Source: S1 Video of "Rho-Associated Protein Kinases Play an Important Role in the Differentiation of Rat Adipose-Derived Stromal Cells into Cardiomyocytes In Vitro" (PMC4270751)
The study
The authors isolate stromal vascular cells from the subcutaneous fat of 18-day-old male Sprague Dawley rats, plate them in a semisolid methylcellulose medium (MethoCult GF M3534), and test whether they can become functional cardiomyocytes in vitro and whether Rho-associated kinases (ROCKs) have a role.

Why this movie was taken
It is part of the basic description of the cultures over time. It is a live, single-panel, transmitted-light view with no fluorescent marker; cultures were observed on an inverted phase-contrast microscope. The caption gives day 9–14 of culture and the text cites it at day 12. It appears to be the standard culture without ROCK inhibitor, but this is not stated for the movie. The paper says the cultures hold mixed cell shapes (spindle, round, rod or tube) and some adipocytes with lipid droplets, but it does not label individual cells in this movie. No clock or scale bar is visible in the frames supplied; frame interval and magnification are not given. Many frames are repeats (about 381 distinct of 1521).

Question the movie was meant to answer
At this stage of culture, do any cells show movement of their own, and if so, which cells, in what pattern over time, and how does it relate between cells?

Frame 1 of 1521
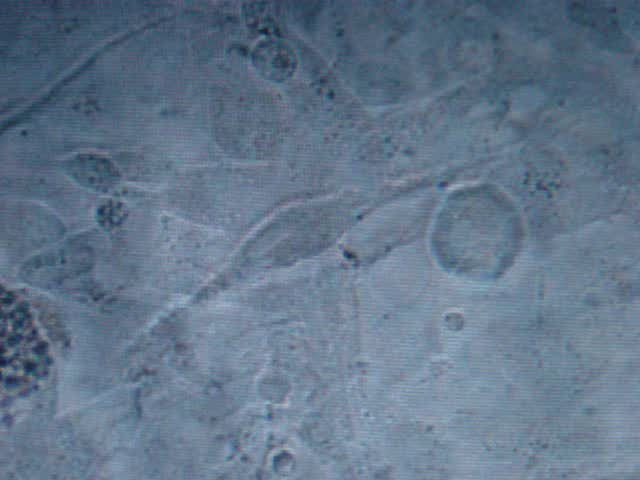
This culture is a mixed population grown from the stromal vascular fraction of rat subcutaneous fat, which normally contains preadipocytes, fibroblast-like stroma, vascular cells and rarer progenitors. After 9–14 days in semisolid methylcellulose, these cells have diversified. A long spindle cell with a swollen body and tapering processes crosses the middle, over or among thin, spread cells whose edges are barely visible. A large, smooth, rounded cell sits beside one of its processes. The cell packed with dark, refractile granules at the edge is probably an adipocyte filled with lipid droplets, and the smaller granular bodies near it could be lipid-bearing or degenerating cells.

The question is whether any cell moves by itself. In known cardiomyocytes, spontaneous depolarization admits calcium, the sarcoplasmic reticulum releases more, and sarcomeres shorten and relax rhythmically; gap junctions can synchronize neighbours. ROCK regulates actomyosin tension and cytoskeletal organization, so it could influence whether stromal cells acquire this machinery.

For now, shape is the only evidence. The elongated spindle cell would suit a contractile cell, but fibroblasts and smooth-muscle-like cells look similar, and no striations are resolved. One frame cannot show beating; a repeated shortening and recoil that stays local to certain cells would, while passive neighbours would merely be tugged.

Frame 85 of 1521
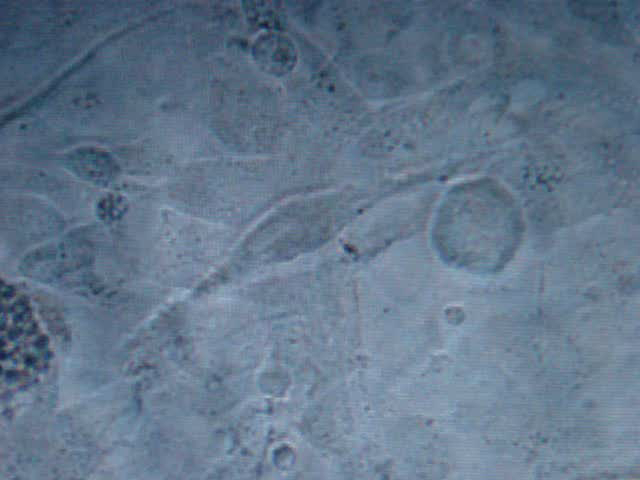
Two cells are already beating by themselves, each with its own shape change. The spindle cell twitches along its long axis about seven times: the specks on its lower and upper processes move toward the body together and spring back. The large round cell twitches about five times, its whole rim drawing inward from all sides and then recoiling, first near frame 7, before the first full spindle twitch near frame 13. Each twitch is tiny, about half a percent of the spindle's length and about 2% of the round cell's diameter, and is over within a few frames.

Shortening this brief, with immediate recoil, fits a calcium transient driving a striated-muscle-type apparatus; slow actomyosin tension in fibroblasts or smooth-muscle-like cells would not release so fast. A pull from outside would shift the round cell one way rather than shrink it around its own centre, so it generates its own force. The two cells usually twitch at different moments, which suggests separate pacemakers. Both are relaxed at frame 85. A drift shared by the whole field lies under these movements and hides them in widely spaced views.

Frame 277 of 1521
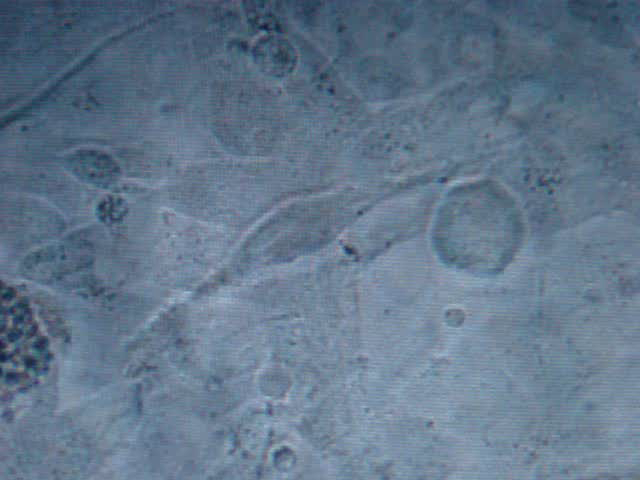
The spindle cell and the round cell keep beating, and their rhythms come apart. The round cell contracts about nine times, mostly about 12–20 frames apart with some longer gaps. The spindle cell contracts about twelve times but unevenly, with close twitches early on and then a pause from about frame 220 to 262. The round cell still contracts twice during that pause, so it does not need the spindle cell to trigger it.

The spindle's two processes always shorten in the same moment, with no detectable lag, so body and processes act as one contractile unit, presumably excited by one rapidly spreading depolarization. Its neighbours are tugged slightly: the sharp-cornered stromal cell and the lipid-laden cells shift toward it with each twitch and do not twitch otherwise, which marks them as passive. Neither beating cell crawls or stays shortened; each returns to the same resting outline. In other rat stromal vascular cultures, elongated and round cells both begin beating individually, and their early calcium transients are independent (PMC5290532).

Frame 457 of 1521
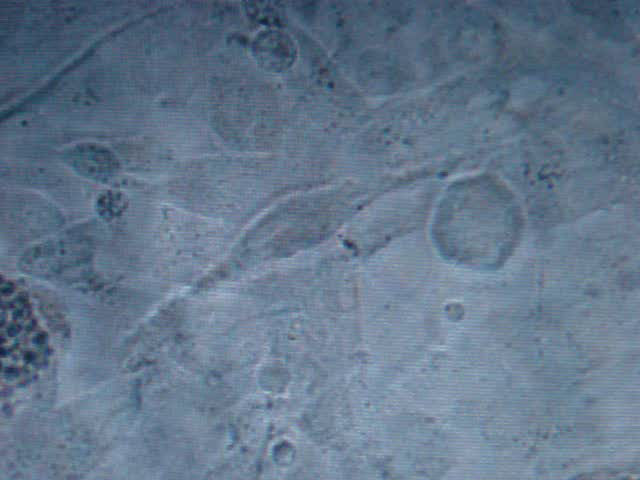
Both cells continue to contract on their own, the round cell about eleven times and the spindle cell about ten. The spindle fires in a run from about frame 328 to 394, with twitches roughly nine frames apart, and then rests until about 442. Through that rest the round cell contracts near frames 412 and 430. Near 385 both cells twitch together, but the spindle twitches before and after it mostly have no partner, so this looks like chance overlap.

A run followed by a pause suggests an immature or unstable pacemaker in the spindle cell, with excitability rising and falling, though conduction failure or calcium depletion could give the same pattern. The round cell's gaps sometimes lengthen to about twice its usual one, as if a beat were skipped. The granules beyond the round cell are pulled a little by twitches of either cell, and the small round body near it moves only with the round cell, so both are passive loads. Between beats both contractile cells regain the same shape.

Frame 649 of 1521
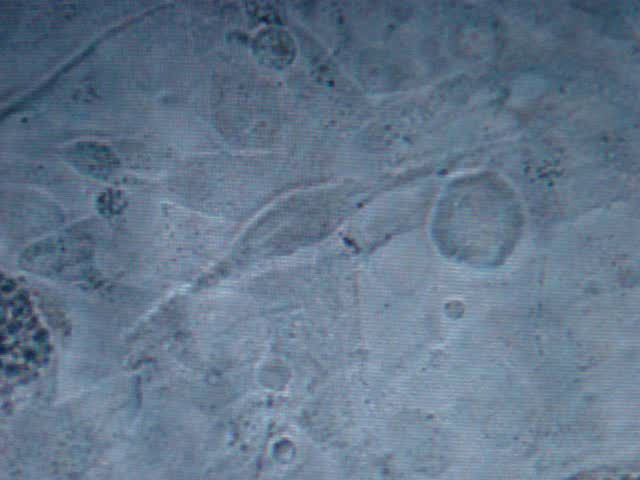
The spindle cell beats about fourteen times here, in two busy stretches, and the round cell about twelve. The spindle is most active from about frame 478 to 526, pauses from about 574 to 610, and resumes at short intervals. The round cell contracts twice near the end of that pause, again without needing its neighbour. Its own longest gap, about 30 frames, falls between 562 and 592.

Both cells twitch near frame 646, so at 649 they are caught almost fully recoiled. Several other twitches coincide as well, but with two cells beating this often some overlap is expected, and neither one regularly leads the other. Lying close together and tugging the same granules is therefore not evidence of electrical coupling. The spindle's lower and upper processes still shorten together, which keeps it acting as a single unit, and its twitch amplitude is about the same as before, with no sign of fatigue.

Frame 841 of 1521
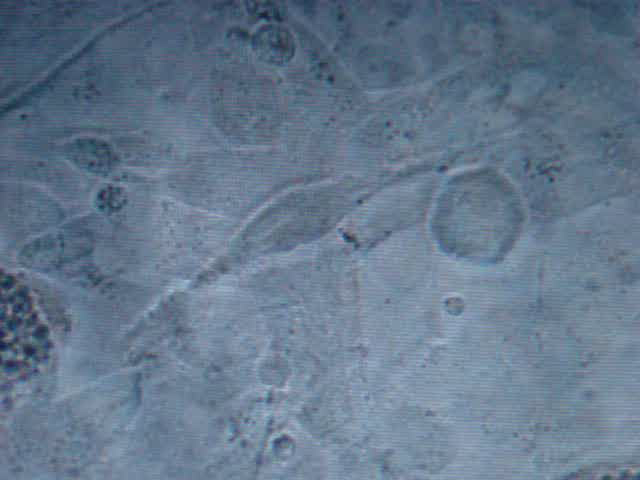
The round cell keeps beating, about eleven times, while the spindle cell slows. The spindle twitches in a run to about frame 703, then only near 739, 766, 811 and 838, so its gaps stretch to as much as 45 frames. The round cell stays near 12–15 frames between most beats through this slowing, with occasional longer gaps, which again separates the two pacemakers.

The spindle's twitches do not weaken as they become rarer. Each still shortens it by about the same small amount, so the change is probably in how often it is triggered and not in its contractile machinery. At frame 841 it is partway through recoil from the beat at 838, whereas the round cell is relaxed. The sharp-cornered stromal cell and the lipid-laden cell remain passive, displaced slightly toward the spindle during its twitches and still otherwise, apart from the shared drift.

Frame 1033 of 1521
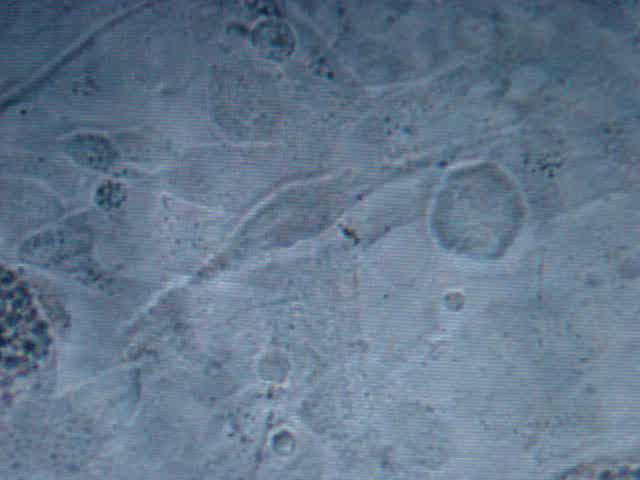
The spindle cell falls largely quiet while the round cell beats on, the clearest separation of the two so far. From about frame 847 to 901 the spindle does not twitch, yet the round cell contracts four times. Over the whole interval the spindle twitches about seven times and the round cell about thirteen, usually about 12–15 frames apart.

The round cell must therefore have its own trigger. In known cardiomyocytes that would be pacemaker depolarization or a spontaneous calcium release from the sarcoplasmic reticulum, but transmitted light cannot tell which. The spindle returns with normal-sized twitches near 901, 919 and then a cluster at 967–1012, so its silence was a pause in triggering, not loss of contractility. If gap junctions join the cells, they are too weak to make one pace the other here. The adipocyte-like and granular cells still show no contraction of their own.

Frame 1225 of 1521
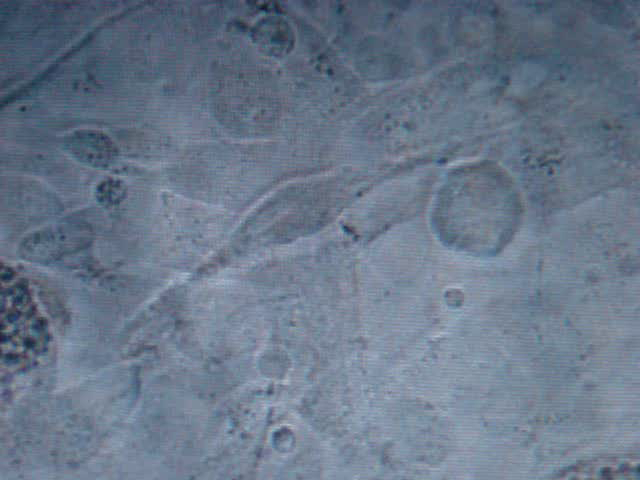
The round cell is at its steadiest, beating about fifteen times with no gap above about 21 frames, while the spindle cell beats about eight times at irregular intervals. The spindle rests from about frame 1084 to 1132 as the round cell contracts three times, then fires a short cluster near 1132–1168 and single twitches near 1201 and 1216. The round cell contracts near 1222, so at 1225 it is caught partway through recoil.

A cell that shrinks from every side cannot simply be pulled by the process lying against it, and it shrinks just as well while the spindle is silent. The pull on the granules beyond it is passive and comes from both cells. The spindle's twitches likewise involve its far process, well away from the round cell, so each cell makes its own force. A fast twitch alone does not prove cardiac identity, since skeletal-type myotubes can also twitch, and no striations are resolved.

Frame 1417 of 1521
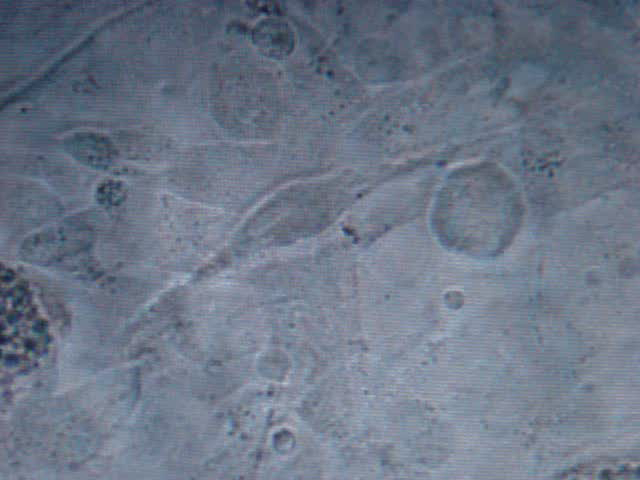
The spindle cell becomes active again and outpaces its neighbour, with about fourteen twitches against about twelve in the round cell. It fires in two runs, about frames 1261–1306 and 1336–1399, with many beats only about nine frames apart. At frame 1417 it is shortened, not relaxed: its two processes are drawn toward the body, while the round cell is at rest.

More twitches of the two cells now fall close together, as expected when both fire often; there is no fixed order between them. The round cell does not speed up with the spindle, and leaves a gap of about 27 frames from 1285 to 1312 while the spindle is still firing. That argues against the spindle driving it, just as the round cell's beats through spindle pauses argue against the reverse. The stromal and lipid-laden cells follow the spindle's pulls by a small fraction of its own movement and then return, showing elastic mechanical contact and no visible excitation of their own.

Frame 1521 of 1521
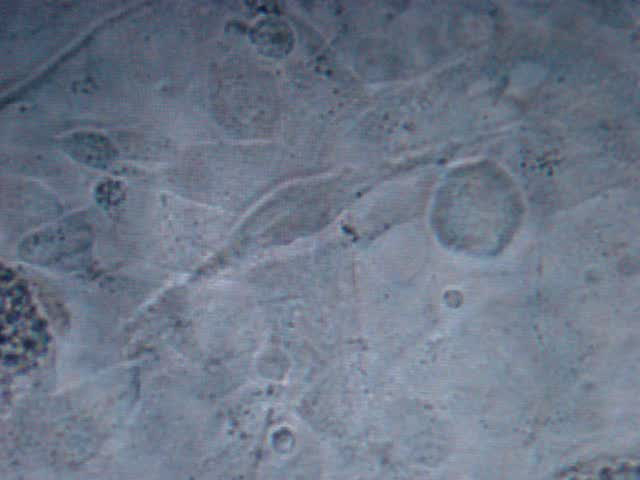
Both cells beat into the last stretch and then end the movie at rest. The spindle cell twitches about five times, the last full twitch near frame 1471, and the round cell contracts about five times, the last near 1498. The quiet at the end is no longer than pauses seen before, so it does not show that either cell has stopped.

The two cells are independent oscillators lying side by side. The round cell's beats cluster around 12–15 frames apart with some skipped or delayed; the spindle's come in bursts separated by rests. Coincident twitches are no more common than chance would give. This is what individually excitable cells would do before effective gap-junction coupling is established, though coupling itself was not measured. Each relaxes to the same outline after every contraction, with no visible migration or lasting shortening, and the lipid-laden and stromal neighbours are only tugged. Transmitted light shows the force but not the sarcomeres or calcium behind it.

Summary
These cultures derive from the stromal vascular fraction of rat subcutaneous fat. By day 9–14 they hold a long spindle cell, thin spread stromal cells, a large rounded cell and lipid-laden, adipocyte-like cells. Two of these cells beat spontaneously throughout the movie. The spindle cell shortens along its axis, both processes moving toward the body together, by about half a percent of its length. The round cell draws in its rim from all sides by about 2% of its diameter. Each twitch and recoil takes only a few frames, much faster than slow actomyosin tension in stromal cells, and fits a calcium-triggered, striated-muscle-type contraction.

The movements are small and lie under a larger drift shared by the whole field, so they are easily missed in widely spaced frames. Over the movie the spindle twitches about 86 times and the round cell about 93. The spindle works in bursts and rests: it is busy around frames 478–526 and 610–703, silent from 847 to 901, and active again at 1261–1306 and 1336–1399. The round cell beats on through the spindle's pauses. Both are at rest at the end. No cell visibly migrates or holds a contraction.

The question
Yes: the spindle cell and the large round cell move by themselves. The round cell is the more regular, with a dominant period of about 13–14 frames and occasional longer gaps up to 36. The spindle cell is irregular, with intervals from about 6 to 54 frames. Their full contractions coincide no more often than chance (18 times, against about 16 expected), neither regularly leads, and the round cell beats during the spindle's pauses. They therefore act as independent pacemakers even though one lies against the other. Neighbours are passive: the lipid-laden and sharp-cornered stromal cells are tugged slightly by the spindle, the small round body by the round cell, and the granules beyond the round cell by both. No third beating cell was detected. Beats per second cannot be given, because the frame interval is unknown, and distinct pictures come only about every four frames, so a smaller lag between cells would be missed.

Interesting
1. A round cell beats as well as an elongated one. In mouse stromal vascular cultures, round cells become elongated, tube-like beating cells, with calcium oscillations beginning in the round phase (PMC7810870). The round cell here could be an earlier stage, but this short movie shows no conversion. My confidence that it contracts is high; that it is a precursor, low. Following the same cell for days with a calcium dye would test it.

2. The two cells touch or nearly touch yet keep separate rhythms. In rat stromal vascular cultures, beating begins in individual cells, and early calcium transients are independent before tight connections form (PMC5290532). Absent or weak gap junctions would explain the pattern; connexin-43 staining and dye transfer would test it.

3. The spindle's bursts and pauses keep about the same twitch size, so its trigger probably fluctuates more than its contractile strength. Unstable pacemaker current or irregular calcium release are both possible. Simultaneous voltage and calcium imaging would separate them, and staining for sarcomeric α-actinin and cardiac troponin would test cardiac against skeletal-type identity, since no striations are resolved.

